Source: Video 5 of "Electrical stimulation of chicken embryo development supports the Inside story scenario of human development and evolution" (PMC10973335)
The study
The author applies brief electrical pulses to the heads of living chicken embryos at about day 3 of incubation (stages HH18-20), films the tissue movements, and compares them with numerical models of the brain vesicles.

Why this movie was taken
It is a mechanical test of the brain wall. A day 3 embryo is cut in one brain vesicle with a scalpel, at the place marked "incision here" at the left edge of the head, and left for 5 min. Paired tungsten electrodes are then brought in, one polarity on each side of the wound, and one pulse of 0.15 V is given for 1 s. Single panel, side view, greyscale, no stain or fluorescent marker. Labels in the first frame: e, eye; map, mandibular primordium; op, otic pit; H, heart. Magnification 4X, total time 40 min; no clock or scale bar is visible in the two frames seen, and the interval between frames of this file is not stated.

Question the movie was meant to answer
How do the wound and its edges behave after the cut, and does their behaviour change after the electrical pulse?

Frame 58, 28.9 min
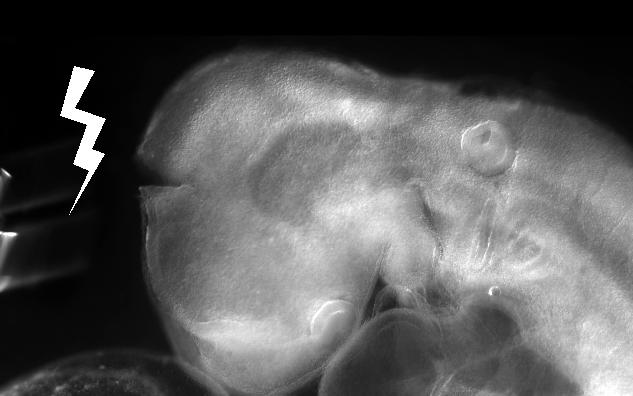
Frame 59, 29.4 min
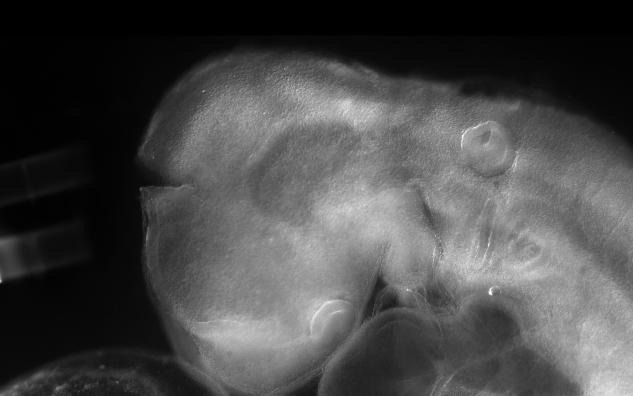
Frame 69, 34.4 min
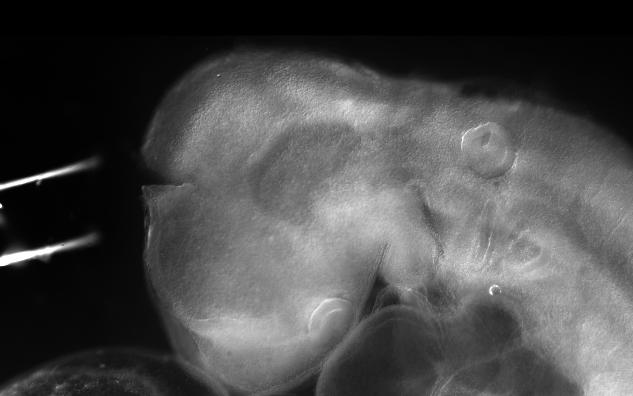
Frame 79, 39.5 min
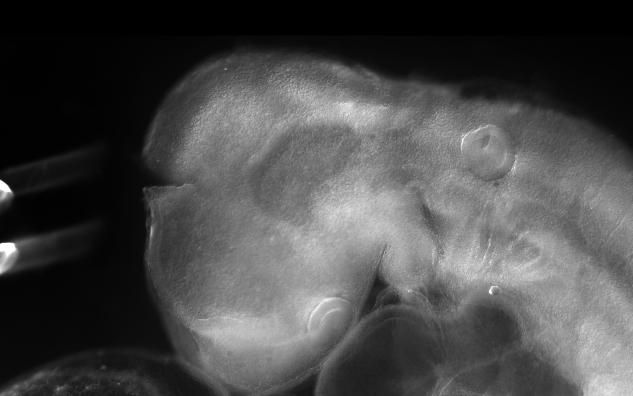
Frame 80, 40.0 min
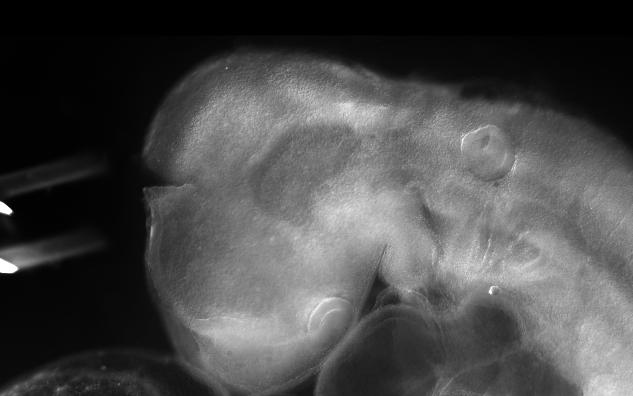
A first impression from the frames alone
The heart outline varies before the electrodes appear and is nearly fixed afterward. Seen: through the intact and cut phases the chamber is sometimes fuller and sometimes narrower from view to view; after frame 58 its outline is almost identical for about 11 min of file time. Inference: the beat probably stopped or weakened greatly around the stimulation. Loss of blood pressure could itself let head tissue change shape, so it competes with direct stimulation of the brain wall. Sampling locked to the beat is a less likely alternative.

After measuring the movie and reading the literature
Embryo heart goes still around the electrical pulse
In this one film of a cut chick embryo brain, the heart wall jumps from frame to frame before the pulse but only drifts slowly in the frames after it, so the heart had probably stopped or become very slow or weak, for a reason the film cannot show.

This rests on one embryo in one movie. No video-rate heart record, sham pulse or temperature record exists, and the attempt to compare other movies failed.

A time-lapse taken every several seconds catches a beating heart at arbitrary points of its cycle, so its wall should jump between frames. Before the pulse it does. With head motion removed and drift subtracted, the ventricle scatters by 0.59 px in the intact phase and 1.11 px after the cut, against about 0.1 px for the otic pit. After the electrodes arrive the scatter is 0.05 px, near the control's 0.03 px. Late comparisons are quiet in 20 of 21, against 5 of 42 earlier; the exception, frame 60, moves with the whole head.

Several checks limit this. The control itself became 3-4 fold steadier, so some of the fall is lower noise. Without drift removal the fall is modest, because the late outline creeps together with the eye: it drifts but no longer fluctuates. Short quiet runs occur before the pulse. Against failure of the measurement, the late wall is sharp and inserted movements of 1-3 px were recovered, though 0.5 px is near the floor. Repeated frames are confined to the title still, frames 1-11.

The simplest explanation is that the heart stopped or became very slow or weak. Sparse sampling cannot separate these, and locked sampling or averaging by long exposure is unlikely but not excluded.

The cause is untested. Pulse, opened heating stage, repositioning and electrode approach all fall between frames 57 and 59, where the view changes, and the cut came before. Electrodes remain in view to the end, although Methods describe rapid removal and closure, so cooling is as reasonable as electricity. The author's own cardiography shows faster beating after 0.15 V, which speaks against a general silencing effect.

The still period is probably 3.5-5 min, not 11: the text gives one frame per 10 s and Fig. 5 labels the late state T0+10 min.

The author reports that bleeding alone shrinks the brain and tips the head back, 5 of 5, so a failing circulation could confound the late tissue behaviour. That is a caution only: the one stable inner profile of the cleft did not change late. The passages and figures read, including Fig. 5, do not mention a still heart. Stopped hearts at this stage are familiar (PMC10586597). What is left as new is an unreported confound of an ordinary kind.

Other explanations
1. Sampling locked to the beat, or samples within one phase: about 0.12. For: short quiet runs before the pulse (frames 15-17, 41-42). Against: the late run is 20 frames and, at the stated 1 frame/10 s, needs a very stable whole-number ratio; very close spacing is unlikely because electrode focus changes between frames and tissue creeps.
2. View, focus, exposure or contrast change hides the beat: about 0.08. For: focus and illumination change at 57-59, the visible part of the ventricle shifts and control noise falls too. Against: wall sharpness is intermediate and injected 1-3 px motion is recovered. Long-exposure averaging is not formally excluded.
3. Frozen or duplicated frames: excluded for frames 12-80.
4. Heart held mechanically while still beating: about 0.05. For: head lies closer to the heart after 58. Against: the atrial region is equally still.
5. Pulse versus cooling, handling or delayed injury as cause: untested; no sham.
6. Lost pressure rather than direct stimulation drives late head change: untested. For: the paper reports that bleeding alone shrinks the brain and rotates the head, 5 of 5. Against for the wound: the only stable inner cleft profile stays 22-24 px after the cut (x=150), so there was little late change to explain at that line; outer profiles were too noisy.

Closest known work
Nearest opened: PMC10586597 (passages). HH18-20 chick hearts stopped by KCl, with slow residual flow and moderate early arterial contraction. Same: stage, stopped heart. Differs: deliberate chemical arrest, vitelline vessels, no brain wound or electrodes.
PMC10973335 (source, opened): same movie; reports acceleration after 0.15 V and head contraction when the heart calms or the embryo bleeds; no stillness reported for Video 5 in what I read.
PMC9674774 (not opened; opening of abstract only): nose morphogenesis, no heart result seen.
Searches (titles and abstracts, open part only) returned no report of heart standstill after head stimulation at day 3.
Left as new: only that the heart in this particular experiment appears still during the post-pulse frames, an unreported confound.

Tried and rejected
Plain SD of flow (heart 1.07, 1.46, 0.79 px) shows only a modest fall, because the post value is mostly slow drift; second-difference and detrended measures were used instead. Chamber brightness was not compared across 57-59 because illumination changed. Absolute chamber size across the splice was rejected because view and focus change. Wound width at x=120, 128 and 136 was unreliable; only x=150 was steady. Heart differences in Videos 3 and 12 were confounded by head rotation: residual heart-area motion there was large after stimulation in Video 3, so it neither repeats nor cleanly refutes the stillness. Checks failed and support nothing. The 11-min duration from the file clock was rejected.

